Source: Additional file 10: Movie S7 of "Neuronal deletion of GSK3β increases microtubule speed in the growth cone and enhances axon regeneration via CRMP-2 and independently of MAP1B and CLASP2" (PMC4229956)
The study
The authors use cultured dorsal root ganglion (DRG) neurons and rodent spinal cord injury models to ask how GSK3β and the microtubule-interacting proteins it phosphorylates affect microtubules in the growth cone and axon growth.

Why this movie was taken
MAP1B is one of the GSK3β substrates tested. Naïve (not previously injured) adult rat DRG neurons express EB3-mCherry (red), which binds the growing plus ends of microtubules, so moving comets mark polymerizing ends. Four panels, left to right: control (EB3-mCherry alone), or with added wild-type MAP1B, ST/AA-MAP1B (S1260 and T1265 changed to alanine, cannot be phosphorylated there) or ST/DD-MAP1B (same sites changed to aspartate, mimics phosphorylation). The MAP1B constructs are in a GFP vector, but only red is shown. Spinning disk confocal, live, 37°C, one frame every 2 s for 200 s, played at 30x. Scale bar 5 µm.

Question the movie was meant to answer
Does expressing MAP1B, or changing its GSK3β phosphorylation sites, affect microtubule growth speed in the growth cone, and if so how?

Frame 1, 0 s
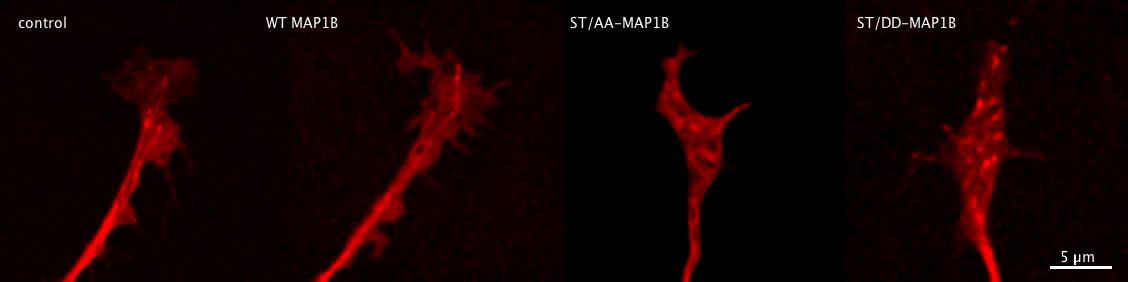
Each panel shows the growth cone of an adult sensory axon, where microtubules leave the tightly bundled shaft and spread into an actin-rich margin of veils and filopodia. Their plus ends grow mostly outward, adding tubulin and stalling or shrinking by turns, and this supports axon advance. EB3-mCherry binds the freshly added tubulin cap and comes off as the cap matures, so a comet marks an end that is polymerizing; unbound EB3 fills the cytoplasm and reveals the cell outline. MAP1B binds the microtubule lattice, and other work suggests its GSK3β-phosphorylated form keeps microtubules dynamic and that MAP1B can also hold EB proteins in the cytosol. The experiment asks whether extra MAP1B, or locking S1260/T1265 as alanine or aspartate, changes how fast plus ends grow.

At the start, the control and wild-type cones have broad, ruffled margins, with EB3 in linear streaks that continue from the shaft, probably bundled or overlapping microtubules. The ST/AA cone is narrow and forked, with mostly diffuse EB3 and few distinct comets. The ST/DD cone holds many short, separate EB3 spots, from the neck into the leading process, consistent with many ends growing at once. With one cell per condition, shape and expression may simply vary, and speed needs later frames.

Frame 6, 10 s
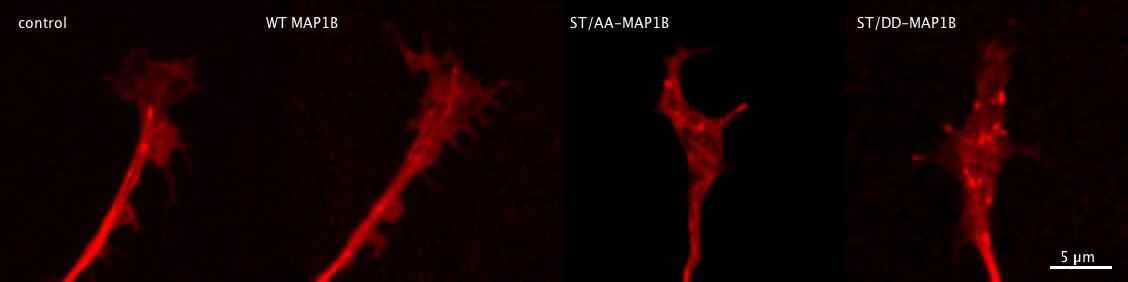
Plus ends are growing toward the tips in the ST/DD cone: a cluster of EB3 comets leaves the neck and enters the central region over about 10 s, while other comets continue into the leading process. Some ends probe filopodia. EB3 brightens in one side filopodium at 2 s, fades, then returns as a spot that moves outward by 10 s, probably a microtubule that stalls or shrinks and is followed by another.

The ST/AA cone is not inactive, as spots become clear along its forked branch and at its filopodium tip. In the control, EB3 briefly lights a side protrusion of the shaft at 2 s, and the streak that reached into the distal veil fades; its microtubule probably stopped growing, or left focus. The bright end at the cone's base keeps growing, but slowly, by about 0.7 µm in 10 s, and a comet in the shaft behind it moves tipward from 6 s. The wild-type streak dims.

All four outlines barely move, so microtubules turn over faster than the cones advance. Comparing growth speeds still needs many tracked comets.

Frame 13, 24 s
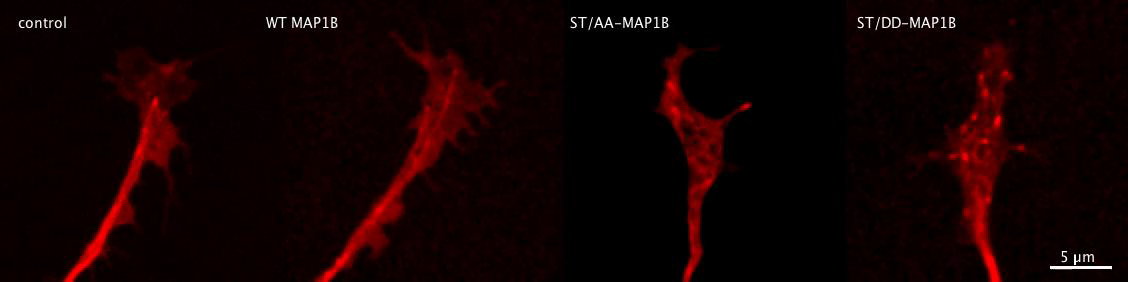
Microtubules in the ST/DD cone keep exploring its margin, and one can now be followed from the neck into a side filopodium. The filopodium's earlier tip comet is gone by 14 s; a new comet runs from the edge of the neck into its base by 20 s and on along it, about 2.6 µm in 12 s (roughly 0.2 µm/s), then dims as a second follows. Another enters the opposite filopodium by 20 s and advances. A comet lost within seconds probably marks an end that paused or shrank, although it may have left focus. Not every end grows outward: one comet backs down the neck toward the shaft from 12 to 22 s, about 1.9 µm at just under 0.2 µm/s, as expected of a microtubule that points the other way or has turned round.

In ST/AA, EB3 stays at the filopodium tip throughout, so that spot may be a stalled end or pooled EB3. Curved, mesh-like EB3 in its centre could be looping microtubules. The wild-type streak persists, so its earlier dimming was probably fluctuation. Control's bright end creeps about 1 µm from 10 to 24 s, and the shaft comet behind it covers 1.5 µm from 6 to 20 s (0.11 µm/s). A few single tracks cannot rank the constructs.

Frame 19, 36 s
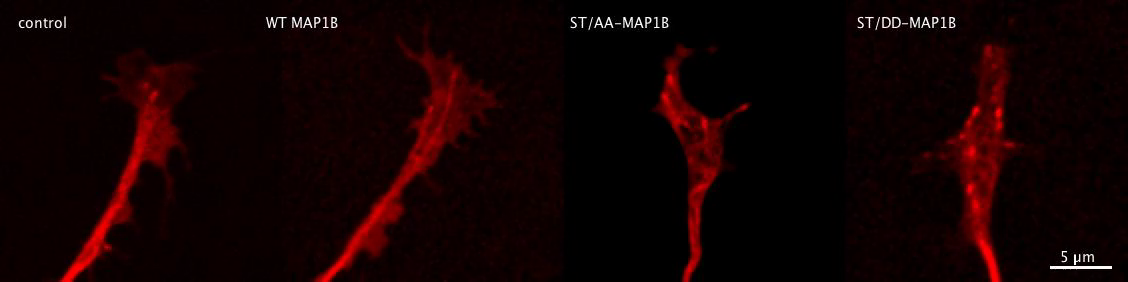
Plus ends in the ST/DD cone are still growing both forward and sideways. Along one margin of the leading process EB3 comets advance at roughly 0.1–0.2 µm/s, too close together to be certain of identities. Another crosses the neck after 24 s and enters the far filopodium, across the neck from the first one followed, where the previous comet has just vanished; it then slows, barely advancing from 34 to 36 s. It may be meeting resistance in the narrow protrusion, perhaps from actin flowing backward. Repeated entry suggests that the filopodium is accessible to successive microtubules. Fresh comets now line both margins at the base of the leading process.

Other cells show slower, trackable growth. In control, the bright end holds its place from about 26 to 34 s, then separate spots lie farther into the veil by 36 s, so growth there has probably resumed; EB3 also lights a side protrusion of the shaft. The tip of the wild-type streak brightens and advances nearly 0.9 µm from 24 to 34 s (0.09 µm/s). In ST/AA, the central mesh rearranges and a spot within it travels about 1 µm toward the filopodium's side from 30 to 36 s, while the filopodium's tip signal stays put. These individual tracks cannot separate the constructs by speed.

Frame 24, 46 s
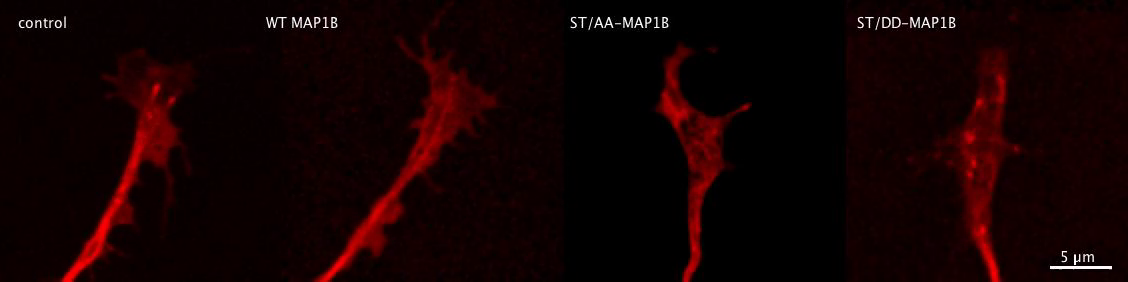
Microtubules in the ST/DD cone now show two growth behaviours within one cell. Along one margin of the leading process, two EB3 comets follow each other toward the tip at about 0.25 µm/s, one from 36 to 40 s and the other to 44 s. This suggests neighbouring microtubules, perhaps guided along the same path. Another runs out along the first filopodium at 36–40 s, about 0.9 µm at 0.2 µm/s, then is lost. The end in the far filopodium instead creeps only about 0.6 µm in 10 s. Its comet is lost at 42 s and visible again at 44 s, so brief defocus or a pause is as likely as a replacement. Since one filopodium supports fast growth and the other slow, a narrow protrusion alone does not explain the slowing; local actin flow or contact with the membrane might.

In control, two EB3-bright ends splay apart at the veil's base by 44–46 s, suggesting that individual microtubules are leaving the bundle. One has advanced about half a micrometre since 36 s. In ST/AA, the spot in the mesh continues to 42 s, about 1.4 µm in all (0.11 µm/s), and the filopodium-tip spot persists. EB3 detail softens in several cells at 46 s, more likely from the image than from the microtubules.

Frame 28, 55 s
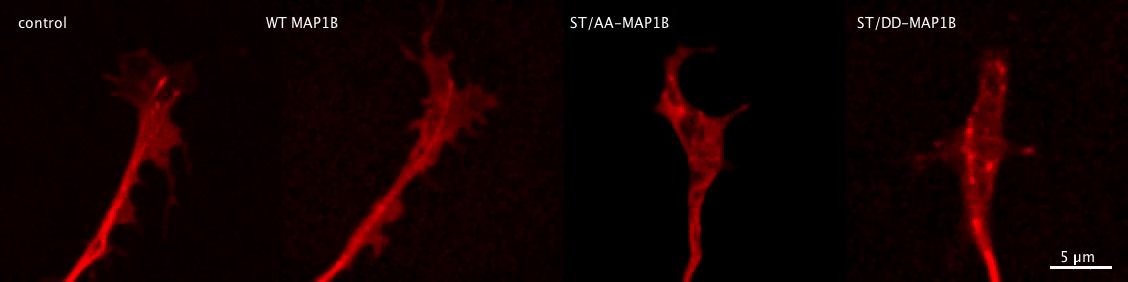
Plus ends in the ST/DD cone keep polymerizing, in more than one direction. On one margin of the leading process an EB3 comet averages about 0.17 µm/s and is no longer distinct by 55 s, probably because the microtubule stalled or shrank, though defocus could hide it. On the other margin, comets follow one another at roughly 0.15–0.2 µm/s. The far-filopodium end creeps steadily at about 0.1 µm/s without vanishing, which makes continuous slow growth more likely than a permanent stall. EB3 spots also enter the first filopodium and reach its outer part by 51–53 s, then dim. In the neck, another comet starts to move back toward the shaft from about 48 s, so a minority of microtubules here have plus ends facing the cell body.

Both splayed control ends grow: one extends about half a micrometre and the other nearly 0.9 µm into the veil (about 0.1 µm/s), similar to the slow ST/DD end. The ST/AA tip signal weakens, so that end or EB3 pool is not fixed, and the brief wild-type spot at 53 s shows no travel. Slow and fast growth occur within single cells, so neither can yet be credited to a MAP1B form.

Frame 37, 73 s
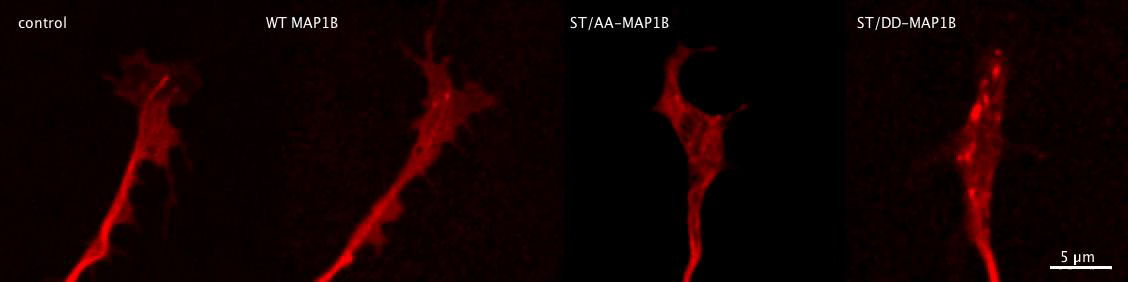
Microtubules in the ST/DD cone lose their foothold in the filopodia while the leading process receives a new wave of growing ends. The far-filopodium end keeps creeping at about 0.1 µm/s until 61 s, supporting slow growth rather than stall. Its comet then fades, leaving only weak EB3 by 73 s. EB3 in the first filopodium fades too. The microtubules have probably paused or shrunk there, but both filopodia become faint, so thinning, retraction or defocus is also possible.

In the neck, the backward comet runs clearly toward the shaft from 55 to 69 s, about 2.5 µm at 0.2 µm/s, as fast as most outward ends. So the neck's microtubules are mostly, but not all, oriented plus end out.

The leading process has few distinct comets at 65–67 s; by 73 s it carries a file of them along one margin. Behind these, a bright cluster advances roughly 1 µm from 65 to 73 s, probably several ends sharing a path. More ends gather at the first filopodium's base without clearly entering.

In control, the faster splayed end grows on at just under 0.1 µm/s to 61 s and then fades; the other persists. A wild-type end creeps from about 60 s at roughly 0.05 µm/s. The shifting ST/AA mesh gives no reliable track.

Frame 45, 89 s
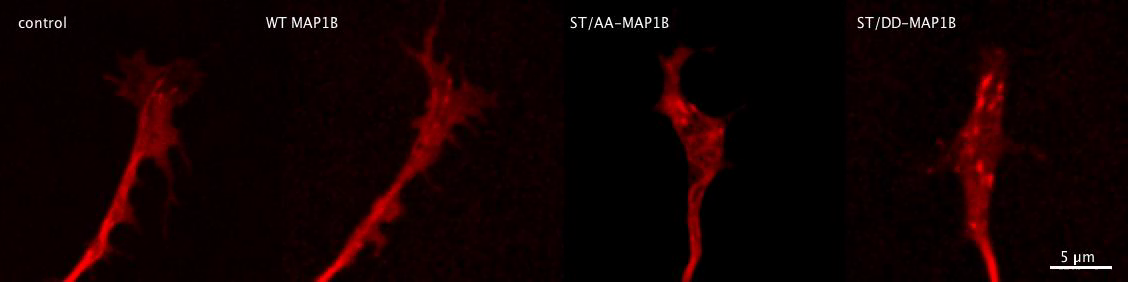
A second burst of plus-end growth fills the ST/DD leading process as the first dies away. The bright EB3 cluster advances about 1 µm from 73 to 79 s (just under 0.2 µm/s), then breaks into separate spots and thins by 83 s, so its ends probably grew together but stopped at different times. By 87–89 s fresh comets line both margins of the process, with more behind them in the neck. This fits a continuing supply of growing ends, though uneven focus could exaggerate the pulses.

The far filopodium did not retract: EB3 at its tip holds still from 79 to 87 s before dimming, which looks more like a stalled end or pooled EB3 than a travelling comet. EB3 also returns to the protrusions opposite.

In the wild-type cone two ends now grow side by side toward the tip, each 0.8–1 µm between 73 and 87 s (about 0.07 µm/s), slow but steady. ST/AA microtubules are active too: EB3 brightens at the base of its filopodium at 79 s and moves a short way along it, but the filopodium's outer part fades from 83 s, so it is thinning, withdrawing or leaving focus. EB3 then gathers at the forked branch's base. Control ends become short spots across the veil's base.

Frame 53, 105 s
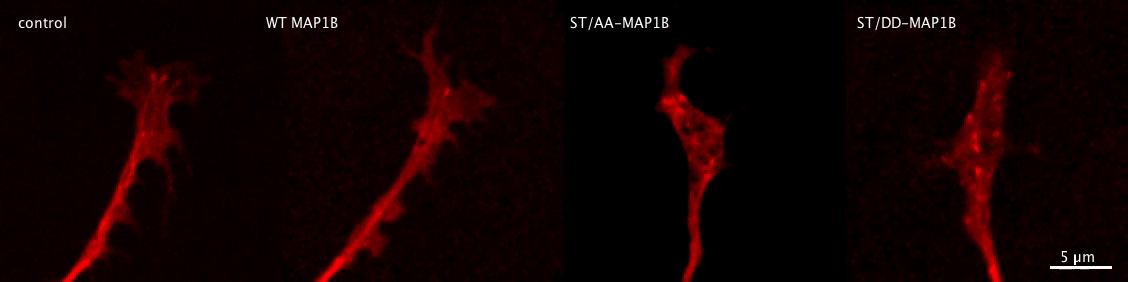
Microtubules in the ST/DD cone keep feeding the leading process, and one plus end there grows without interruption for longer than most. Its EB3 comet runs from the base of the process up one margin, about 3.5 µm between 89 and 105 s (roughly 0.22 µm/s), so a single end can sustain this growth for at least 16 s. A comet behind it on the same margin only creeps, at about 0.1 µm/s or less, so growth differs even along one path, perhaps through local contact with actin or the membrane.

In the neck, a bright EB3 comet slides back toward the shaft, about 1 µm between 89 and 93 s (just over 0.25 µm/s), passing ends that grow outward beside it. It then becomes hard to separate from new comets arriving from the shaft. Oppositely growing ends therefore share this region. EB3 in the filopodia stays weak and intermittent.

Control ends still form short spots at the veil's base, with little net advance. A wild-type end creeps steadily at about 0.05 µm/s, while that cone's veil narrows and its marginal filopodia shorten. In ST/AA the long filopodium is lost from view by 95 s. The mesh rearranges around EB3-poor gaps, consistent with curved microtubules skirting organelles, though this is a guess.

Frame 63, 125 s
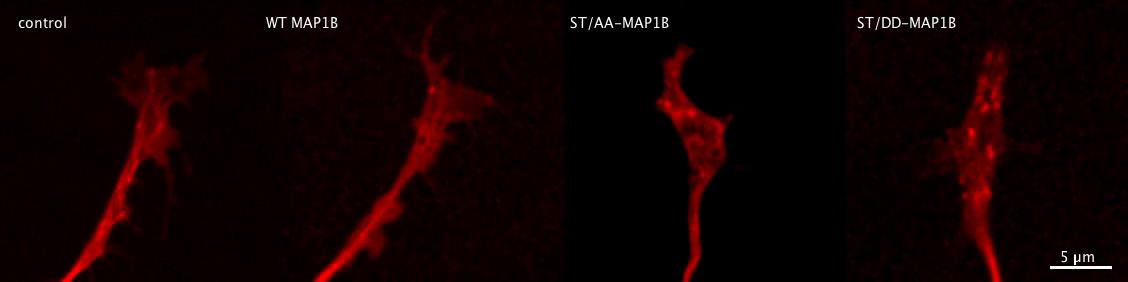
Plus ends in the ST/DD cone start another round of growth, moving from the neck into the leading process. One EB3 comet can be followed up the neck margin for nearly 3 µm from 111 to 125 s (0.2 µm/s), so growth sustained for over 10 s is not unique to the end tracked earlier. On the other side, EB3-bright ends slow as they enter the leading process, though comets here are close enough to be confused. Another comet backs toward the shaft from 119 to 125 s, at about 0.17 µm/s. EB3 in the protrusion beside the neck nearly holds its place from 115 to 121 s and then fades, fitting a stalled end or pooled protein.

The other cones now give usable tracks. In control, a comet crosses the broad base from the shaft into one side of the cone, about 2 µm from 113 to 125 s (0.15–0.2 µm/s), as others climb the opposite side, so two microtubule bundles flank an EB3-poor middle. In ST/AA, a comet runs about 1 µm along the lower margin from 105 to 111 s (nearly 0.2 µm/s), another moves into the forked branch, and a short protrusion reappears from 115 s where the filopodium was. The wild-type end still creeps at about 0.05 µm/s. Fast growth is thus not confined to ST/DD.

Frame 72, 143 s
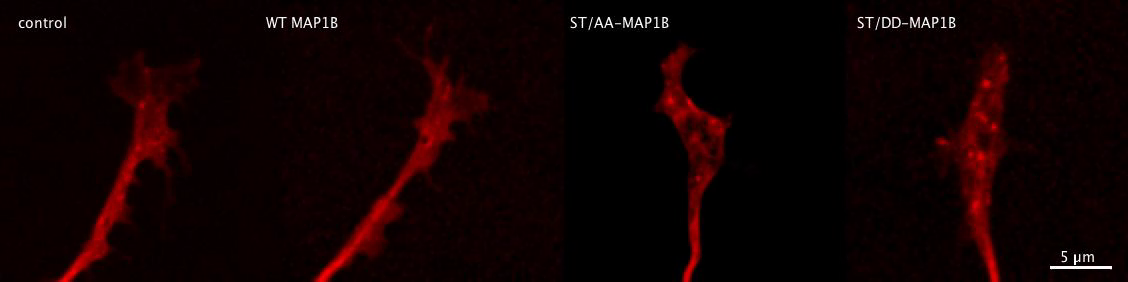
Microtubules in the ST/DD cone keep growing, but neighbouring ends run on different schedules. One EB3 comet beside the neck advances about 1 µm from 125 to 129 s (roughly 0.2 µm/s), barely moves until 133 s, then fades by 137 s, a growth-then-pause sequence within 10 s. It halts beside a gap low in EB3 that persists to 143 s, possibly an organelle that excludes cytoplasm. On the opposite margin of the leading process, another comet creeps at about 0.1 µm/s from 131 to 143 s, so slow growth can be sustained too. New comets follow through the neck.

EB3 spots occupy the neck's side protrusion at 129–133 s and fade; a bright one returns at 143 s, so microtubules probably probe it repeatedly.

Control streaks in the distal veil fade, by stalling or defocus, but behind them an end climbs one of the two flanking bundles, about 1.4 µm from 133 to 143 s (0.14 µm/s). So this cone's microtubules still grow toward a veil they no longer visibly enter. In ST/AA, discrete spots sharpen among EB3-poor gaps by 143 s, showing growth continues there. A wild-type spot advances about 0.4 µm from 135 to 139 s and is lost.

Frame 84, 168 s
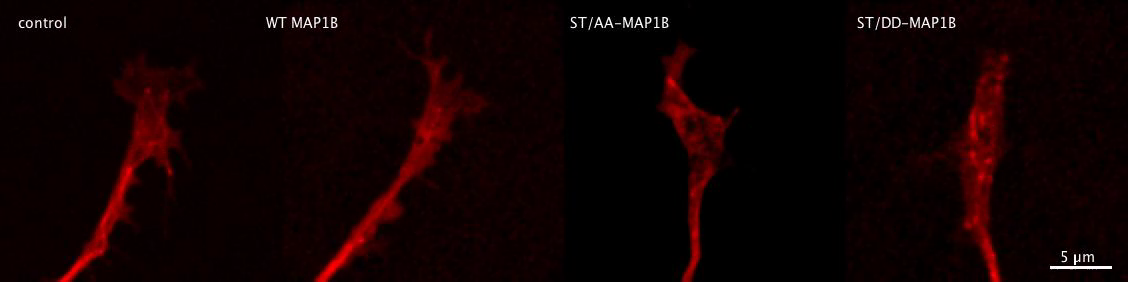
Plus ends in the ST/DD cone now stream past the EB3-poor gap in the neck instead of ending beside it. That gap keeps its place from 143 to 168 s while comets pass on both sides, which strengthens the idea of an organelle that excludes cytoplasm and that microtubules must skirt. A bright EB3 cluster edges along its margin at about 0.14 µm/s from 147 to 160 s, while a comet farther back in the neck probably covers nearly 3 µm from 152 to 168 s (just under 0.2 µm/s), though crowded ends could be confused. Along the neck's edge another comet moves the other way, toward the shaft, from 149 to about 162 s at roughly 0.12 µm/s. In the leading process, a file of ends reaches its distal margin by 164 s. The neck's side protrusion loses its bright spot within 4 s and then holds only faint EB3, so that entry was brief or left focus.

In ST/AA, an end creeps along the margin of the forked branch without a break, about 1.7 µm from 143 to 164 s (under 0.1 µm/s), and EB3 reappears at the tip of its now short filopodium by 164 s. Control ends on the two flanking bundles creep back toward the veil at about 0.05 µm/s, and EB3 lights a side protrusion by 168 s. Wild-type ends offer no clear track here.

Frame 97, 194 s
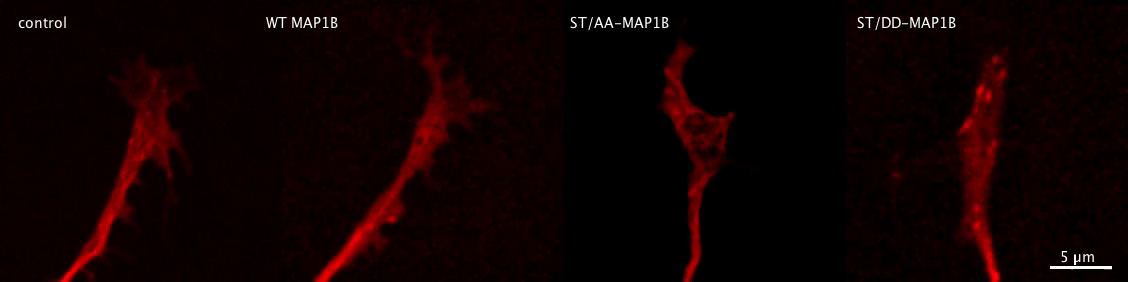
Plus ends in the ST/DD cone now grow far into a side protrusion while others fill the leading process. An EB3 comet travels outward along a thin protrusion beside the neck, about 3 µm from 176 to 194 s, reaching roughly 5 µm from the neck. It moves at just over 0.2 µm/s until 186 s and then about half that, though it is lost at 188–192 s, so its identity is not certain. Microtubule entry there can therefore be sustained, not only brief as at 168 s.

The neck's crowded comets at 170–172 s give way to diffuse EB3 by 176 s. So many vanishing together suggests defocus, and the 172 s image is unusually sharp, but the lower neck stays sparse while comets crowd the process, so supply may also have dipped. New ends arrive from the shaft by 186–190 s, at about 0.2 µm/s. The EB3-poor gap returns in the same place, fitting an organelle.

ST/AA's mesh sharpens into curved strands around gaps, probably bent microtubules. Control streaks reappear toward the veil, one end creeping at about 0.05 µm/s. A wild-type end advances nearly 1 µm from 180 to 190 s (0.09 µm/s), and EB3 marks a wild-type shaft protrusion.

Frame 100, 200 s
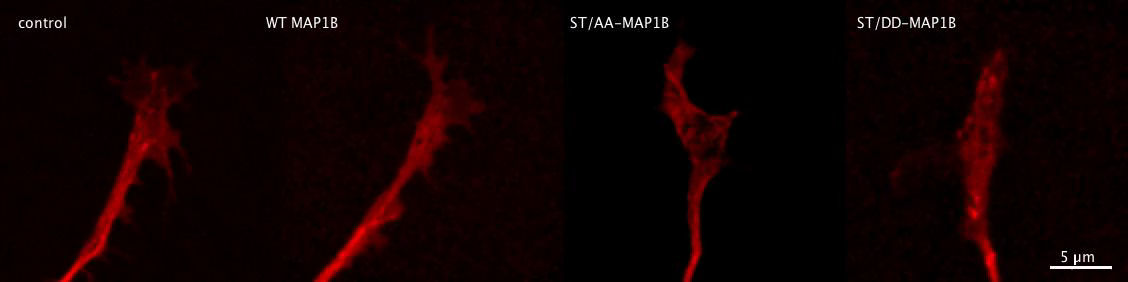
The microtubule end that grew far into the ST/DD protrusion has now stopped near its tip. Its EB3 signal holds position from 194 to 198 s and dims by 200 s, as expected when a plus end stalls and loses its cap, though defocus is possible. A comet pair in the leading process still advances about 0.9 µm by 198 s (roughly 0.2 µm/s). In the lower neck, spots blur at 196 s and return sharply at 200 s slightly farther forward. Such recovery favours focus drift over a lapse in supply, as I had allowed at 194 s. Several EB3-poor gaps now show there, probably organelles.

Control EB3 marks a distal veil end, ST/AA filopodium-tip EB3 brightens in place, and a wild-type spot flashes.

Over 200 s the cones barely advanced while plus ends turned over repeatedly. ST/DD gave the most tracks, mainly 0.1–0.25 µm/s, and a minority ran back toward the shaft. Control and ST/AA ends ranged from about 0.05 to 0.2 µm/s and the few wild-type ends from 0.05 to 0.1 µm/s. The ranges overlap between most cells, and one cell per condition cannot show whether MAP1B or its phosphorylation changes growth speed; that needs many tracked comets from many cells.

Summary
In these sensory growth cones, microtubules leave the axon shaft and repeatedly grow into and withdraw from an actin-rich margin. EB3 binds their newly added caps, so moving comets report growing plus ends.

The ST/DD cone showed this best. Ends entered filopodia on both sides of the neck by 20 s, and a later one crept along the far filopodium until about 61 s. Successive groups filled the leading process around 73, 89, 125 and 164–168 s, although changing focus may exaggerate these pulses. One end grew without interruption from 89 to 105 s. Another probably grew about 3 µm along a protrusion from 176 to 194 s, then stopped. A minority ran back toward the shaft (12–22, 53–69, 87–93, 119–125 s).

Growth was sparser and mostly slower elsewhere, but trackable. Control ends splayed from the bundle at 44–46 s and grew into the veil, and a comet crossed the cone's base at 113–125 s. Wild-type ends crept tipward at 73–87 and 89–121 s. ST/AA comets ran along its margins at 105–111 and 143–164 s, within a curved EB3 mesh, and its long filopodium was lost by 95 s. The cones reshaped their margins but barely advanced over 200 s, so microtubule exploration was not matched by net axon advance.

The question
The movie answers this only in small part. EB3 marks growing ends in every condition, so no construct abolished polymerization. Tracked ST/DD comets had a median near 0.13 µm/s, with many at 0.2–0.25; control ends had a median near 0.07 µm/s, and individual wild-type ends moved at 0.05–0.1 µm/s. Yet control and ST/AA also held comets of 0.15–0.2 µm/s (105–125 s), and ST/DD held many near 0.1. The gap between these single cells is not convincing evidence that phosphomimetic MAP1B speeds growth: cone shape and distance from the margin differ too. In adult mouse DRG growth cones the median is 0.11 µm/s, smaller cones have faster comets, and removing MAP1B lowers the overall median by only 9% (PMC6056669), so any effect on speed may be small. Pooled tracks from many cells, matched for cone size and MAP1B expression, are needed.

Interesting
1. Some plus ends slow in distal or narrow regions of the ST/DD cone (32–61, 115–125, 186–194 s), though others cross them at full speed (20–24, 36–44 s). In adult mouse DRG cones comets within 2 µm of the front are slower with or without MAP1B (PMC6056669). Backward-flowing actin or membrane resistance may oppose growth. I am moderately confident of the slowing, less so of its cause. Imaging actin alongside EB3 and blocking myosin II would test this.

2. Roughly one in seven ST/DD tracks ran toward the shaft, at up to 0.2 µm/s or more. These may be microtubules oriented plus end inward, or ones that bent round near the EB3-poor gaps. In normal adult mouse DRG cones 82–88% of comets run outward, and loss of MAP1B adds backward ones (PMC6056669), so this fraction need not be due to ST/DD. Confidence is good that they occur, low on cause. Labelled tubulin would show whether the microtubules loop.

3. EB3 is in streaks in control and wild-type cones but separate spots in ST/DD (0, 89 s). Phosphomimetic MAP1B might loosen bundles or alter EB3's binding, but cell shape, focus or EB3 expression could explain this. Confidence is low. Measuring comet density, comet length and lattice-bound EB3 at matched expression, with endogenous MAP1B removed, would separate these possibilities.

